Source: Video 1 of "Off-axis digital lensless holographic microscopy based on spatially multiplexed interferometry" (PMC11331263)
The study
The authors build a lensless holographic microscope (LESSMIM) that uses a diffraction grating to record off-axis holograms, and test it for label-free quantitative phase imaging (QPI) on test targets, microspheres and living cells.

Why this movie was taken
It tests the method on moving cells. Living human pancreatic tumour cells (PaTu 8988T), suspended in culture medium, are pumped through a microfluidic channel (1 mm wide, 20 µm high) with sheath fluid on both sides (sheath 10 µl/min, sample 2 µl/min). No stain is used. Left: recorded off-axis hologram, out of focus, with fine carrier fringes. Middle: numerically focused QPI image reconstructed from it; grey level is phase delay (0 to 8 rad, brighter is larger). Right: tilted pseudo-3D view of thickness calculated from the phase with an assumed average cell refractive index (0 to 25 µm); green outlines are cell boundaries from automatic thresholding. Recorded for 5 s at 40 frames per second, 2 ms exposure. Scale bars 100 µm.

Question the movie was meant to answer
Can single cells moving in flow be imaged, brought into focus and outlined from frame to frame, and how do they appear and move?

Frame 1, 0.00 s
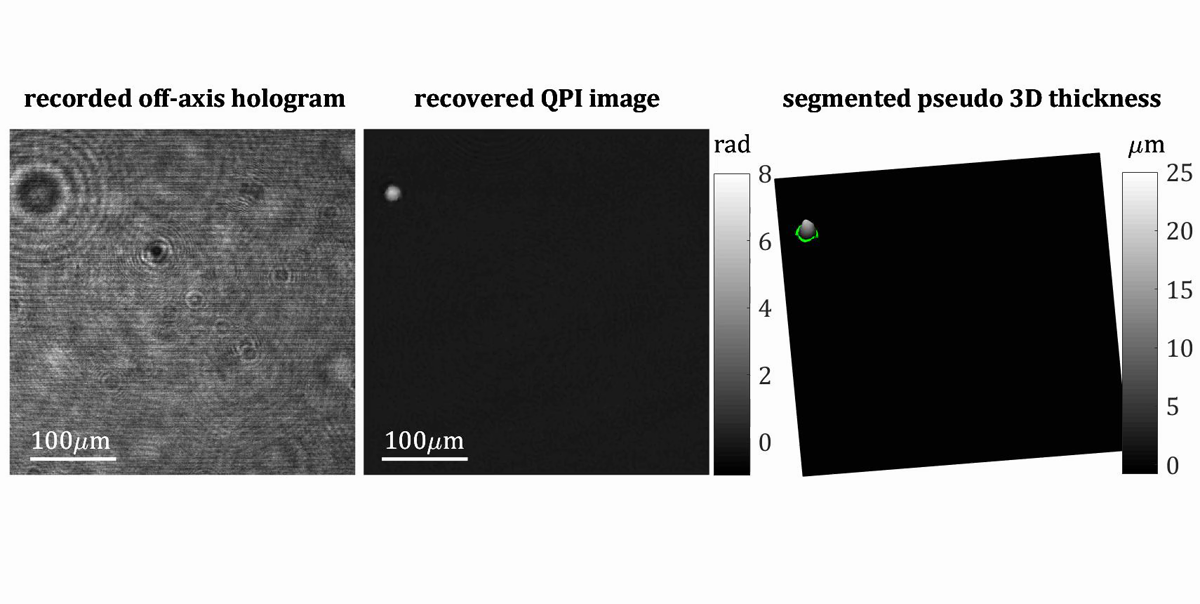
The system is a dilute suspension of PaTu 8988T cells, a pancreatic tumour line that normally grows attached and spread on a surface. Once detached, such cells typically lose their spread shape and round up, because the contractile actomyosin cortex beneath the membrane pulls against the pressure of the cytoplasm with no adhesions to resist it. At this scale flow is laminar, so the two sheath streams should confine the sample stream and the medium should carry the cells passively. The channel is only 20 µm high, so a large cell nearly fills its height and may feel drag and shear from both walls.

No dye is needed: proteins and other solutes give cytoplasm and nucleus a higher refractive index than the medium, delaying the light. The delay therefore reports thickness and intracellular density together. The experiment asks whether single drifting cells can be focused and outlined in every frame.

At the start, one cell is in view, near the edge of the field. It is compact, nearly circular and roughly 20 µm across, with its greatest delay toward the middle, as expected for a rounded, unattached cell. Its peaked relief assumes one average refractive index, so it is not a true surface. The hologram's other rings have no counterpart in the phase image, so they are probably not cells. One frame cannot show motion or viability.

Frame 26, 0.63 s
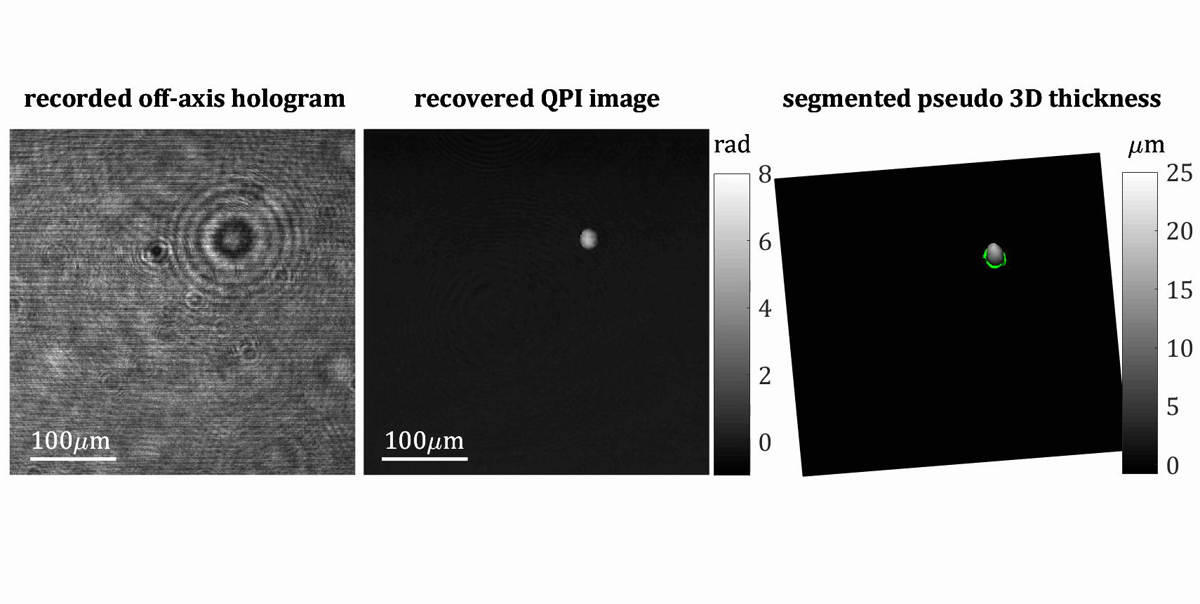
The flow carries a succession of cells through the view, mostly singles and touching pairs (0.10-0.23, 0.38 and 0.58 s) with one trio at 0.33 s, so the cell now in view is probably not the one seen at the start. Its position alone cannot give a speed or direction. The nominal pump rates imply roughly 10-18 mm/s, enough to cross the field in about one or two camera frames, which fits contents that change at every view. Yet the cells show no obvious 20-37 µm smear from the 2 ms exposure. Slower travel would explain the sharpness but would keep each cell in several successive views, and none persists. The effective exposure may be shorter, or the views may not be true neighbours in time.

In the pairs and the trio each cell is still rounded. They may be incompletely separated neighbours, recent daughters or chance contacts. PaTu 8988T has lost E-cadherin (PMC3688853), so other adhesion molecules would have to hold any true group together. The current cell is slightly oval, which could reflect cortical shape, orientation or shear. The small hologram rings stay put while cells come and go, supporting their reading as fixed dirt.

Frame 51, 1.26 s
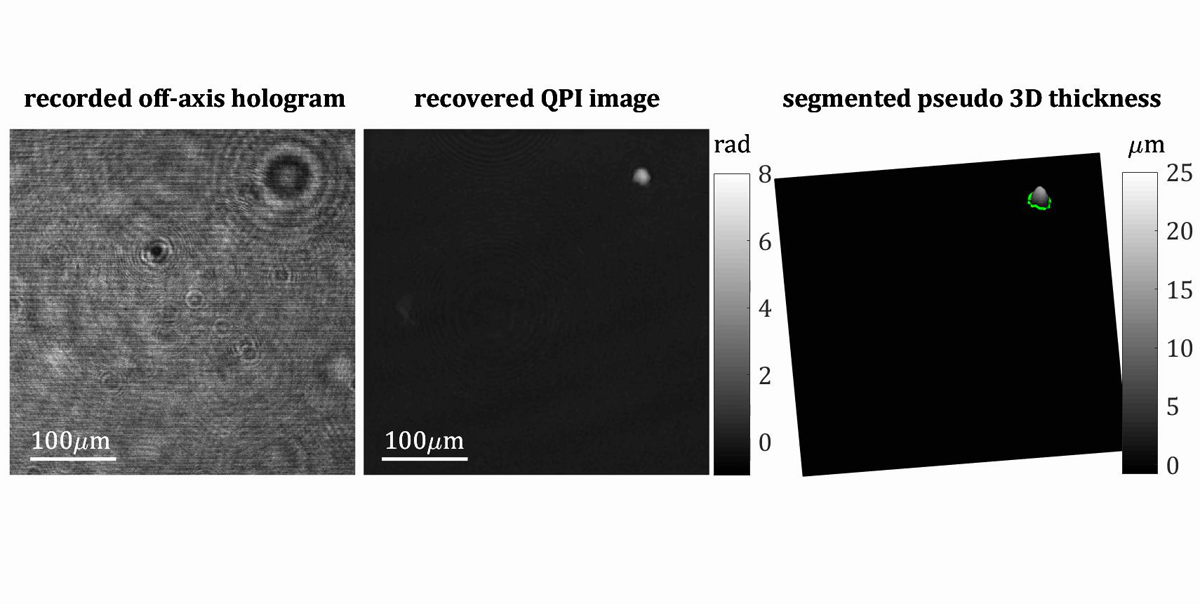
The sheath flow may be holding the cells in a loose stream. Successive cells pass anywhere along one axis of the field, whereas on the other most lie within a band about 185 µm wide. The pump ratio predicts about 90-170 µm, so this would be imperfect hydrodynamic focusing: single cells at 0.66 s and a pair at 1.09 s fall outside the band, the pair by some 70-80 µm. The asymmetry suggests, but does not prove, which axis the flow follows. The arrivals are irregular, one or two cells at a time, as expected from random spacing in a dilute suspension. None can be followed between these views, so direction and speed remain open.

The cells stay compact but differ in size and phase delay, probably reflecting differences in volume and dry mass. At 0.68 s a body of about 8 µm sits beside one cell, and at 0.73 s a smaller, weaker body is in focus but not outlined, so thresholding misses some objects; these could be small cells or fragments. Touching pairs pass repeatedly, the latest at 1.16 s. The current cell's uneven outline might be a bleb or merely threshold noise.

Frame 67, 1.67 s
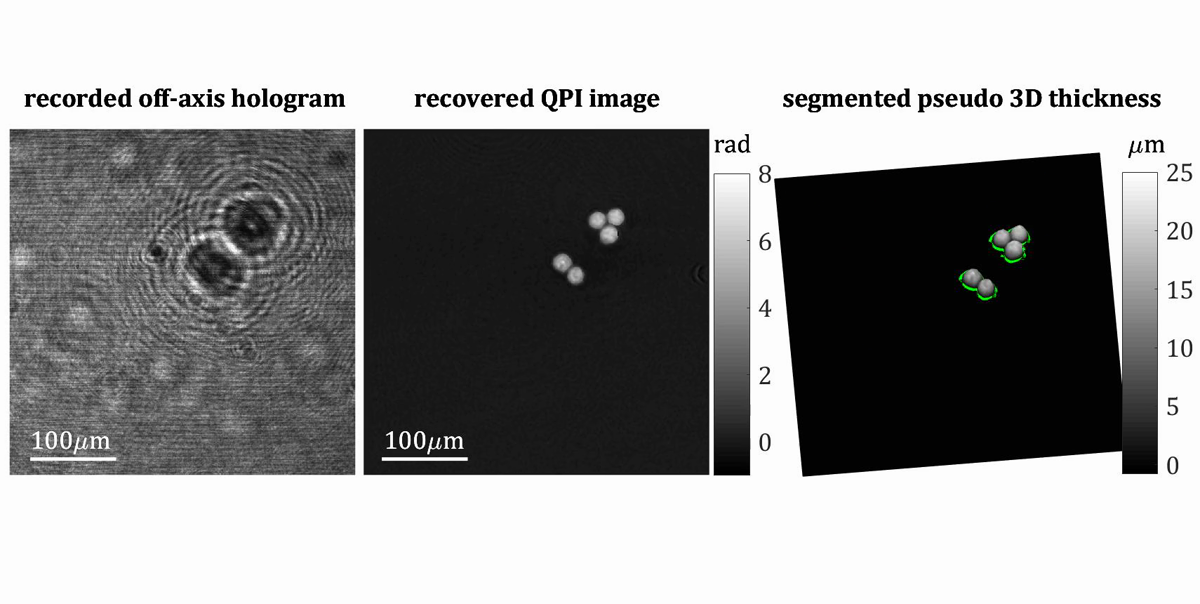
The suspension carries clusters as well as single cells: a bent row of three passes at 1.34 s, a pair at 1.39 s, then nine cells together at 1.62 s as an open group of four, a pair and a trio, and now a compact trio beside a pair. So many touching cells in a sparse stream are unlikely to be chance neighbours. They probably remained attached after dissociation or re-adhered in suspension. Each keeps its own rounded phase peak with a narrow contact, suggesting that cortical tension outweighs adhesion, although hydrodynamic crowding remains possible. The outlines join touching cells, so segmentation finds groups more reliably than individuals.

At 1.59 s, a cell has a small, weakly delaying body beside it, possibly a bleb or debris. The groups need not be one cluster rearranging, because unrelated cells pass between them.

The single cells at 1.44 and 1.46 s are not new arrivals: those views repeat the ones at 0.96 and 1.21 s exactly, so the displayed sequence is not a strict record of time. Cells now span about 260 µm across the presumed stream, though most still lie on the same side of the field, so any focusing is loose.

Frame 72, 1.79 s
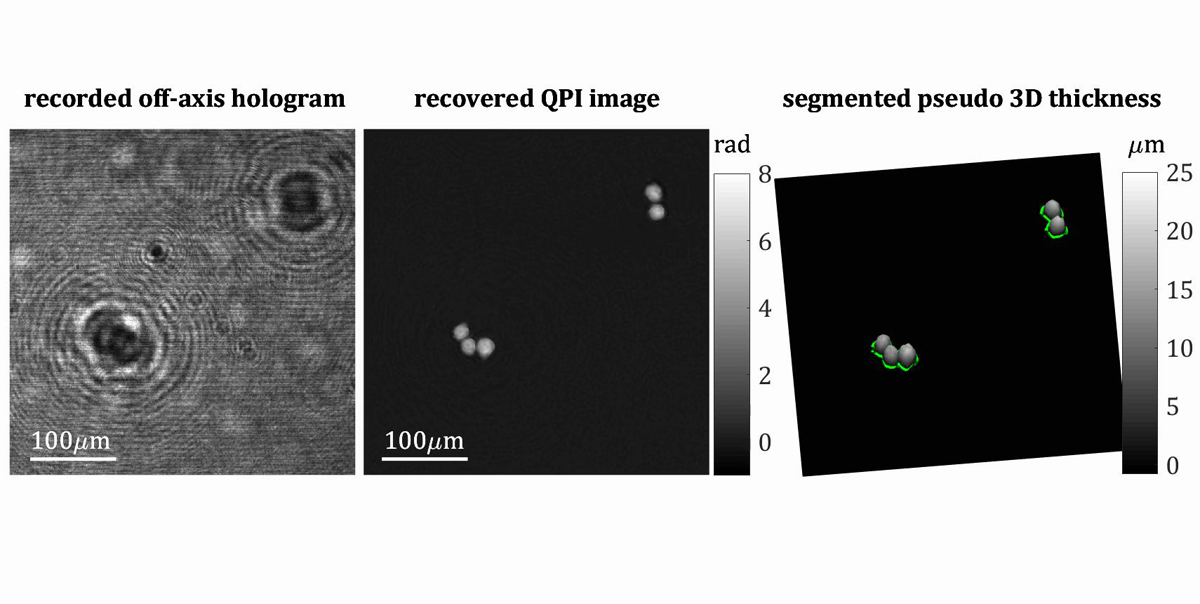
The stream keeps delivering separate cells and small clusters: a single cell, then a row of three with another single cell, two more single cells, and now a bent trio with a pair. The current groups are not the earlier trio and pair rearranging, because neither appears in the intervening views. The trio remains open, with three rounded peaks and narrow contacts. That suggests adhesion that holds neighbours together without pulling them into a compact aggregate, though incomplete dissociation would look similar. At 1.74 s, a larger cell carries a small attached body, possibly a bleb or debris.

No cell follows a consistent path. If these views were truly 25 ms apart, such turnover would need roughly 10 mm/s, yet the cells lack the 20 µm smear expected from a 2 ms exposure. Together with the repeated views just before, this makes it likely that the displayed frames are not consecutive. Arrivals now reach the side of the field that earlier cells rarely used, as at 1.77 s, so the stream is either broad or beginning to shift sideways.

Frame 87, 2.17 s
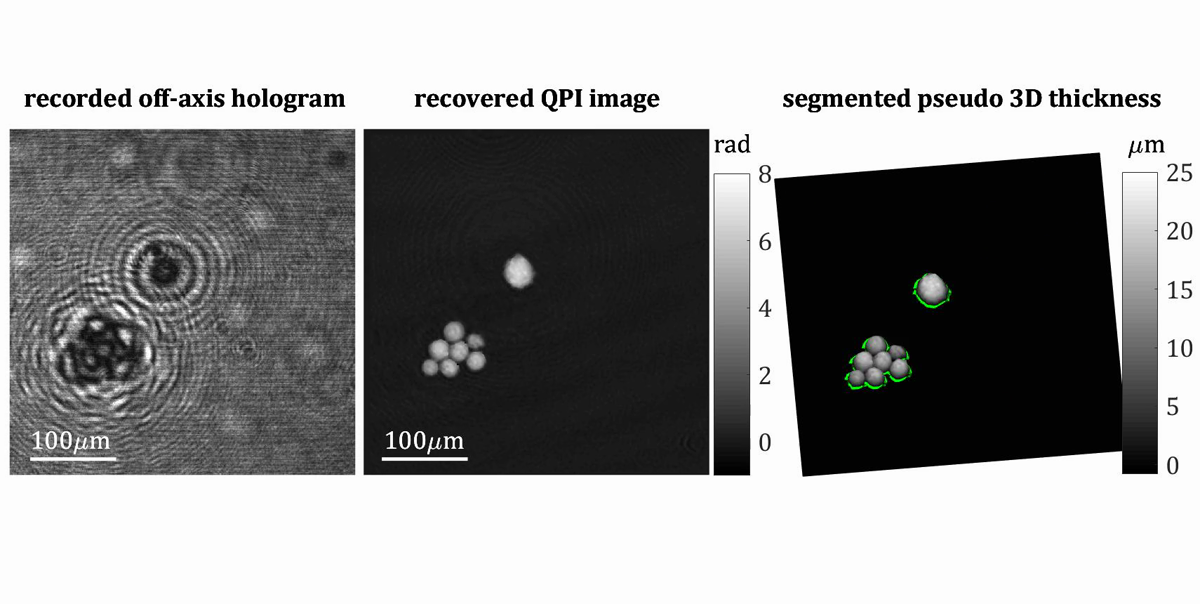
The suspension now carries a larger, more tightly packed aggregate: about seven cells travel as a raft, after pairs, a branched chain of five, a trio with a pair and separate single cells. Most members keep rounded phase peaks, so they have not merged. The raft looks one cell thick, with no doubled delay from stacked cells; the 20 µm ceiling probably holds it flat. Its compactness qualifies my suggestion that adhesion leaves clusters open, since packing evidently varies. One member delays light weakly, perhaps because it is smaller or has lost dry mass.

Beside the raft, a much larger body, about 35-40 µm across, has a high, textured phase plateau. Its total phase, which scales with dry mass, is about four times that of a typical single cell. It is wider than the channel is high, so if this is one cell, the walls probably flatten it. A polyploid or multinucleate giant cell, known from other tumour lines (PMC5923373), would fit, as would a tight aggregate with unresolved boundaries.

Since 1.82 s most arrivals have lain some 150 µm from the usual earlier position on one axis, with no shift on the other. A sheath-confined stream moving sideways, perhaps through unequal sheath flows, would do this, so the flow probably runs along the other axis. No cell can be traced between views, so the raft's assembly was not observed.

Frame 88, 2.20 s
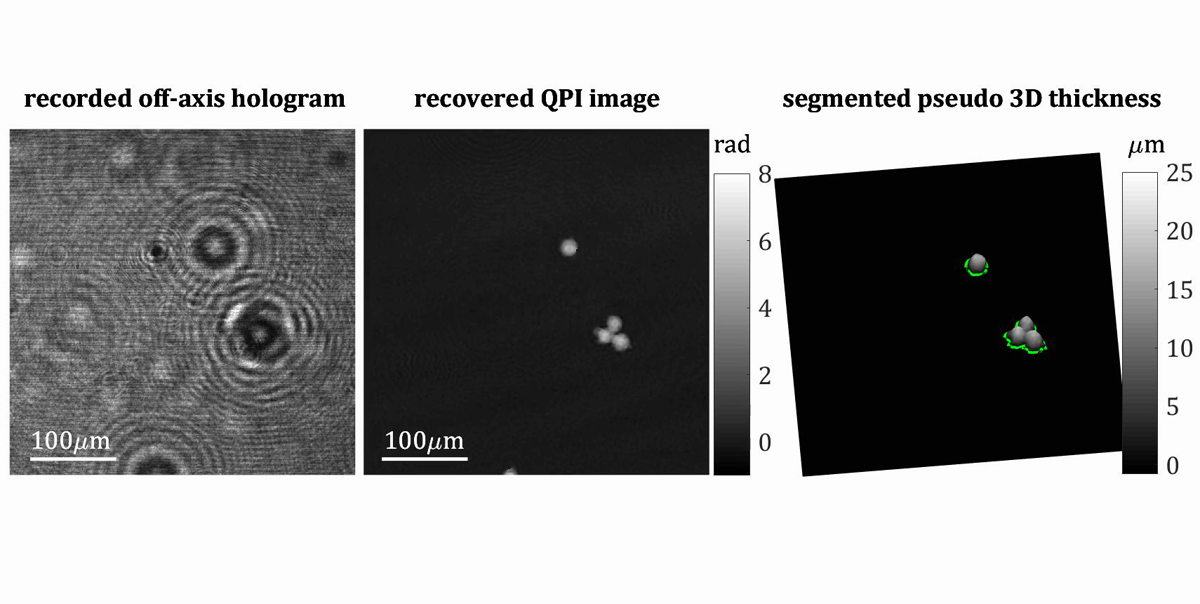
The flow has carried away both the seven-cell raft and the very large body and brought in ordinary-sized cells: one single, a compact trio, and another just entering or leaving at the field edge. The raft probably did not break up into the trio, because the large body vanished with it and the replacements lie elsewhere. That body was evidently not lodged between the walls. If it was one flattened cell, its cytoplasm and cortex must be soft enough to let it slide through.

The new cells are about 20 µm across and delay light less than the large body did, so its high phase was probably a real difference in thickness or dry mass rather than a shift in scale.

The trio's cells form a triangle, each close to both others, unlike the earlier open rows. Adhesion or crowding could produce this. One member has an uneven, lobed side, possibly a bleb, where membrane has detached from the cortex, or an attached fragment.

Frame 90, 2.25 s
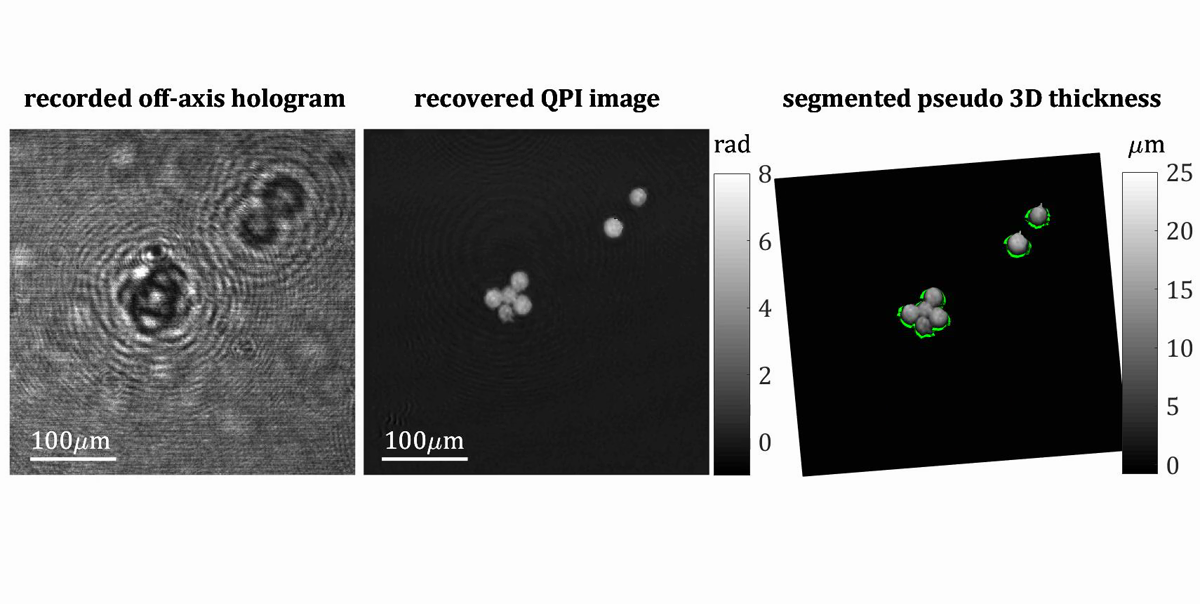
The suspension now carries a five-cell cluster and two separate single cells, after the lone cell and the trio gave way to two widely spaced singles. The trio did not visibly recruit two cells, because it is absent from the view between; the quintet probably arrived already joined.

Four of its cells surround a central one. Each still has a distinguishable phase peak, and delay does not double where they meet, so this looks like another single layer, probably kept flat by the low channel. The central cell delays light less than most of its neighbours, perhaps because it is smaller or thinner. One outer cell is dimmer and patchy, which might mean lost dry mass or membrane damage, although phase noise is possible.

The two singles sit about 50 µm apart, too far to be touching. They remain round, but the fine spikes on their reliefs are probably reconstruction artefacts rather than protrusions.

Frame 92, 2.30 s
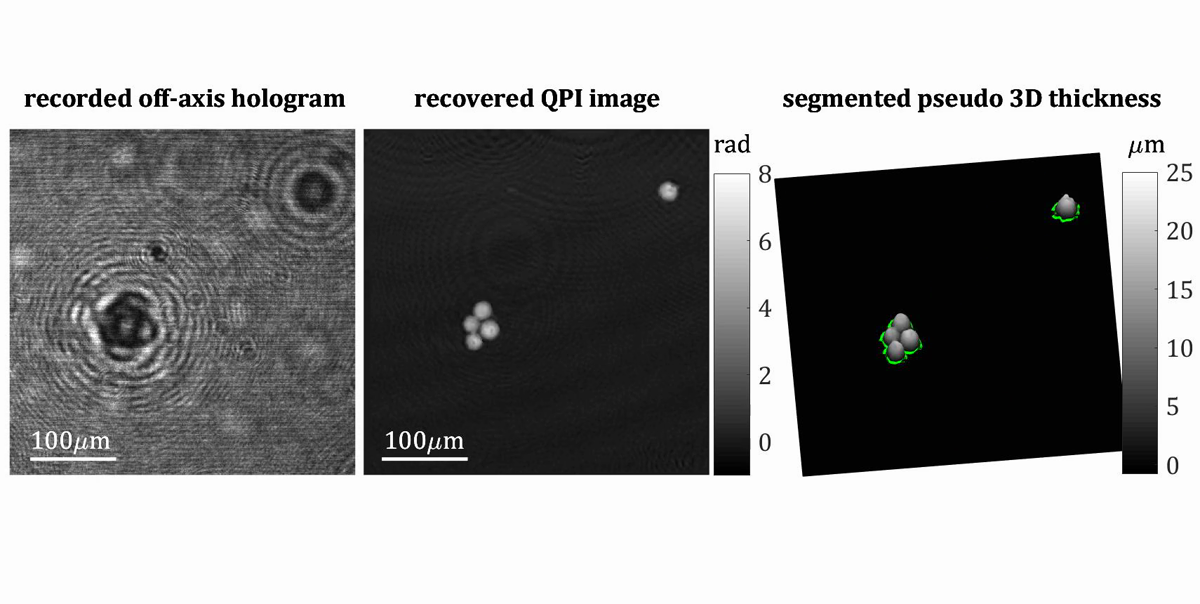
The stream now delivers a four-cell cluster and a distant single cell. The five-cell group did not simply shed a member: between the two views only one lone cell is present, well away from where either cluster lies, so the quartet is probably a separate aggregate.

Its cells form a flat rhombus, with neighbouring centres about 21-24 µm apart, roughly one cell diameter. This packing gives four equal spheres in one layer the most contacts, whereas a free cluster could reach one more as a tetrahedron. A tetrahedron of such cells would need more height than the 20 µm channel offers, so confinement probably favours the flat form. Adhesion strength cannot be read from packing alone. All four keep distinct, rounded phase peaks; one inner cell delays light less, suggesting less thickness or dry mass.

The single cell's delay peaks off-centre, perhaps from an eccentric dense region such as nucleoli or granules, although phase noise could also produce it.

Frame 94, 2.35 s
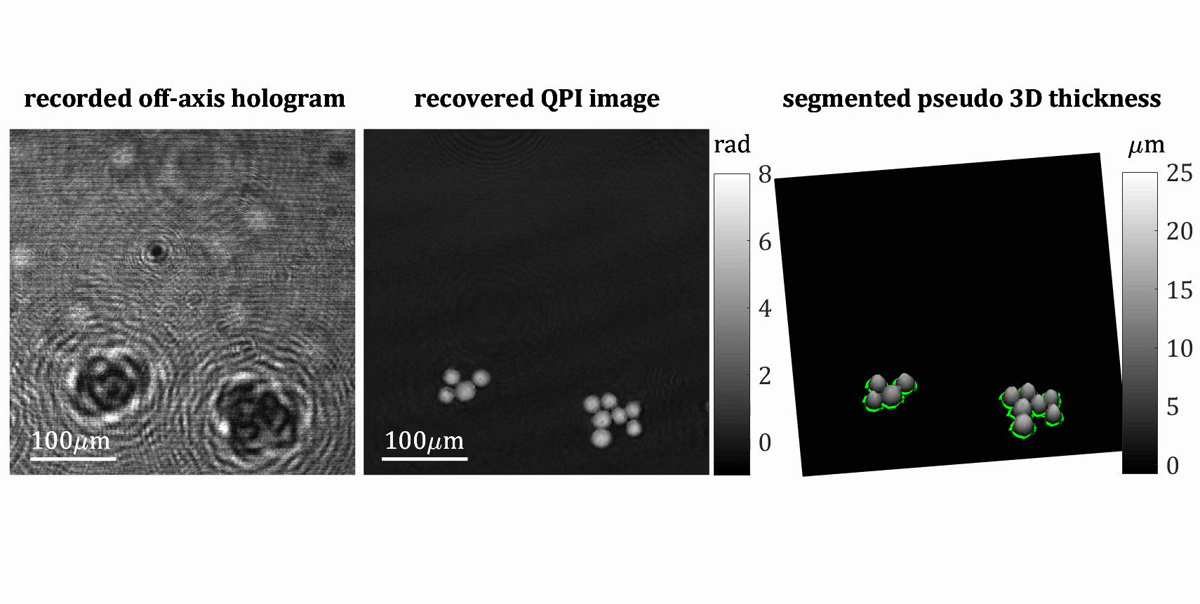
The stream now brings an open four-cell cluster and a branched seven-cell one, after the rhombus and lone cell gave way to a bent trio. These are probably separate arrivals: no single direction of travel links them, and the rhombus would have had to lose a cell, then regain one.

The new quartet is a triangle with a fourth cell joined only through its largest member, so confinement does not by itself produce the rhombus I discussed earlier. The septet, roughly 70 µm across, likewise has side arms and gaps, unlike the compact raft at 2.17 s. Low adhesion-driven compaction or incomplete dissociation would fit.

Arms held by apparently single contacts have survived this far. In shallow channels, velocity is nearly uniform across the width away from the side walls, so in-plane shear on these clusters is probably weak. Their cells keep rounded, separate phase peaks.

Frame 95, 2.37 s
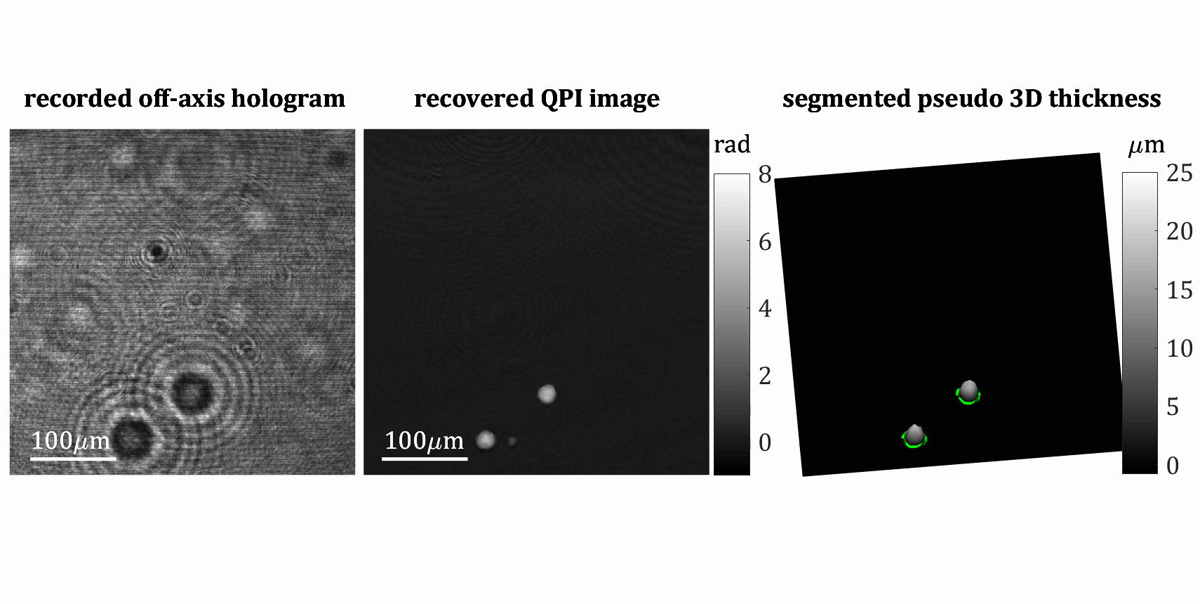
The flow has replaced both clusters with two separate single cells and a small free body. The four- and seven-cell groups probably left intact: their eleven cells are gone, and two well-spaced cells are not what disintegration would be expected to leave. The newcomers are about 90 µm apart, each around 20 µm across and rounded, with similar phase delay, so they look like ordinary detached cells of similar thickness and dry mass. Their diffraction rings overlap in the hologram, yet focusing and thresholding separate them.

The small body, roughly 8 µm across, lies beside one cell with a clear gap. Its weak delay may simply follow from its thinness and need not mean dilute contents. It could be a shed bleb, apoptotic fragment or debris; being unattached, it shows that such bodies also travel freely, so those seen touching cells earlier need not be blebs. Like the body at 0.73 s, it escapes outlining.

